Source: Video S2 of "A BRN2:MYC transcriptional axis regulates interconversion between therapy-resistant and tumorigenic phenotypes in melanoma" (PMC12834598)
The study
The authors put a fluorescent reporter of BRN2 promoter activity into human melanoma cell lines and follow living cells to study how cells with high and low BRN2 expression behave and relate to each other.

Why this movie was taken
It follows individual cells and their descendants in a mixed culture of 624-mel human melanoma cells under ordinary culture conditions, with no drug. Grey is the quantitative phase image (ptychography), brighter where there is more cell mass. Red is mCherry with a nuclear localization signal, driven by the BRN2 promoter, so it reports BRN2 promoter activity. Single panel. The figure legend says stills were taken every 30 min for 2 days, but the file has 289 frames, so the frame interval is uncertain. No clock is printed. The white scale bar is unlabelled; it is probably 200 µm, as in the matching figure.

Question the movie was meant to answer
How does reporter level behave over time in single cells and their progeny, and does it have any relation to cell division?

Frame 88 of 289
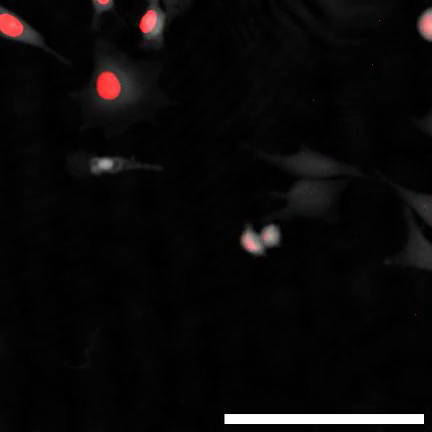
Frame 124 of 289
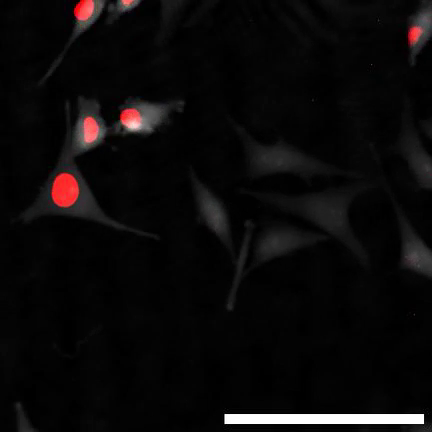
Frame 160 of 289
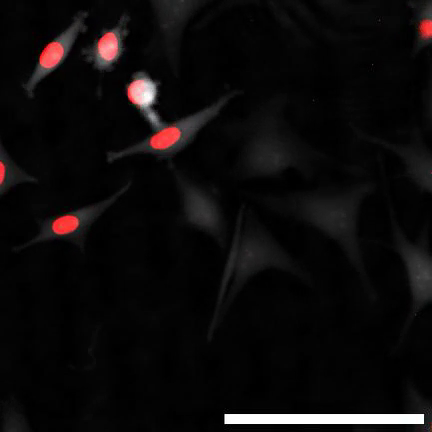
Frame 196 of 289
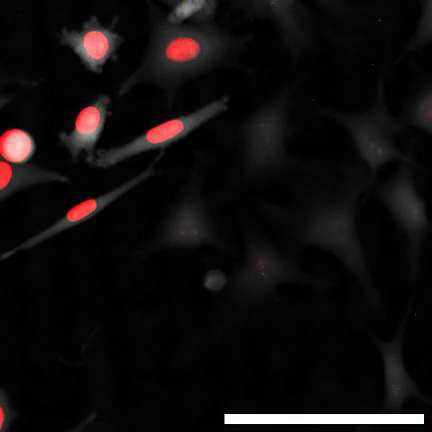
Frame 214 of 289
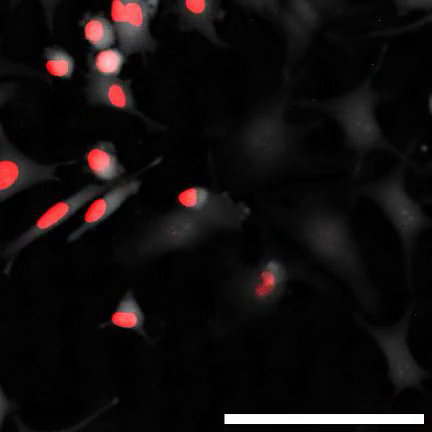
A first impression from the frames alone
One low-cell division yields a third small body, and all three products have abnormal fates. Seen: the central cell gives two spheres at 88. By 91 a small dense spot with mCherry sits where the daughters meet, and at 99 it is a small separate spindle with faint mCherry. It stretches into a rod beside one daughter and collapses into blebs near 165. Inference by tracking: the daughter beside it is the flat cell that never divides again and gains reporter. The other daughter waits about 185 frames, rounds at 273-274, and stays an undivided sphere to the end. Other low cells divided after 86 or 157 frames. This would fit a faulty mitosis, such as tripolar or asymmetric cleavage or a large micronucleated fragment, producing unbalanced daughters. If so, the reporter gain may reflect genome damage or arrest and not spontaneous state switching. The notes treat these fates separately.

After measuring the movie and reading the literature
One melanoma cell splits into three unequal parts
In one of about 31 filmed divisions, a melanoma cell gave two normal-sized daughters plus a small third piece that later died, but the reporter rise in those daughters was also seen in a neighbouring cell whose birth left no third piece, so the odd split does not explain it.

A BRN2-low cell in mid-field makes an abnormal division, the only one of its kind in 31 divisions followed across two movies (1 of 8 here, 0 of 23 in the other). It is flat at frame 84, a sphere at 85-87 and two lobes at 88; at 89 a small third lobe sits between them, and by 94 it is a separate spindle. It did not crawl in: displayed phase sums to about 88k in the mother and 37.0k, 35.7k and 11.4k in the products, as well balanced as a neighbour's division. The piece, about 13% of the mass, becomes a rod, lasts about 75 frames (19 h if frames are 15 min apart) and blebs to death near 165.

Whether it held chromosomes is untested; there is no DNA label. Its red spot at 91 is weak evidence, because compact low cells look red in this display: the mother's mitotic sphere does, and newborn daughters flash red and fade.

The tracks hold. The right daughter, 3-2, does not divide and gains reporter. The left, 3-1, rounds after about 186 frames, against about 155 for neighbour 2-2, at the same mass, so its delay is modest. Its smooth sphere then lasts at least 16 frames, when other mitoses take about 2-6 here; that is unusual, but the film ends first, a red cell is pressed against it, and one blebbing cell elsewhere also stays round for long.

The claim that faulty mitosis drives reporter gain has no direct test, and its nearest control speaks against it. Cell 2-1, born with no third body, also stops dividing and gains red. That control is imperfect: its birth at 79-83 looks stacked, not a clear figure-of-eight. Figure 3C, whose division times match that lineage, shows both daughters rising, including the one that divides again. Long interphase, time or density would suffice, though I did not separate these. The step in 3-2 at 206-207 coincides with the dead sister lying over its nucleus, but red was already rising and remains afterwards.

The paper shows this lineage in Figure 3B with the rod unlabelled; Figure S3 shows only two-daughter cycles, and I found no discussion of the event. Multipolar divisions with unequal segregation are well known (PMC2289843; also). What remains is one example and a caution: a lineage illustrating spontaneous switching began with an aberrant division, and a sphere's red colour is weak evidence for 3-1's final state.

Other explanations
(a) Passing cell or old debris: against, continuous frames, empty surround, mass balance; 0.03. (b) Track swap: against, every frame 196-289 followed and the paper labels the same 3-1 and 3-2; 0.05. (c) Anucleate fragment or cytokinetic remnant: for, small, thin rod, dies, no nuclear red after 91; against, 13% of mass, spreads, lives about 75 frames; about 0.45. (d) Minor chromosome-bearing product: for, separate red spot at 89-91, which compactness alone can give; about 0.5. (e) Reporter gain caused by genome damage: for, both daughters (2 of 2) gain; against, 2-1 gains with no third body and 2-2 rises in Fig. 3C yet divides; untestable directly; 0.07. (f) Reporter rises with long interphase, time or density, with a nonlinear display adding an apparent threshold: for, 3 of 3 long-interphase low daughters followed; cause not tested; about 0.55. (g) 3-2's jump at 206-207 caused by dead-sister contact: timing matches (n = 1), but red was rising from about 189 and persists after the debris moves off at 216-217; 0.07. (h) 3-1's lasting sphere is mitotic arrest, dying rounding, or an effect of the red cell pressed against it: cannot tell. Long roundness alone is not unique: a red, blebbing cell in the other movie stays rounded for more than 20 frames without dividing.

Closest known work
Nearest opened: PMC2289843 (passages): multipolar mitoses in three human cell lines (1-7%), unequal segregation, nullisomy common; same kind of event, but chromosomes were visualised, with no cell mass or reporter. PMC13325660 (passages): spontaneous tripolar mitosis with viable progeny and altered transcription, MCF10A, no BRN2. PMC4773363 (passages): one accidental movie of a one-to-four division, all daughters viable. Not opened, abstracts only: PMC10602348 (multipolar divisions typically give inviable progeny), PMC4274116 (mass partitioning at cytokinesis), PMC6411009 (BRN2 in DNA damage response), PMC9287415 (BRAF V600E suppresses cytokinesis). Left as new: only one mass-balanced example with a 13% third product in a BRN2-reporter lineage.

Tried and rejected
Passing-cell origin. mCherry in the third body as proof of a nucleus. 3-1 as an overgrown polyploid cell: rounding mass equals 2-2's. 3-1's final sphere as proof of reporter gain. Debris as the only source of 3-2's red: red persists after it leaves. My earlier words 'clean' and 'normal' for P2's division were too strong and are narrowed; the earlier 2-5 frame mitosis range becomes 2-6. Possible smaller counterexample, not measured: a phase-dense bead beside 2-2's daughters at 245-255, origin unknown. One candidate in the other movie (195) is not a division, one (237) is at the edge; both left out of the 23. The division at 287-288 here ends too soon to score. Threshold masses failed in crowded frames. Reporter boxes include neighbours at times (3-1 at 219 and 255).

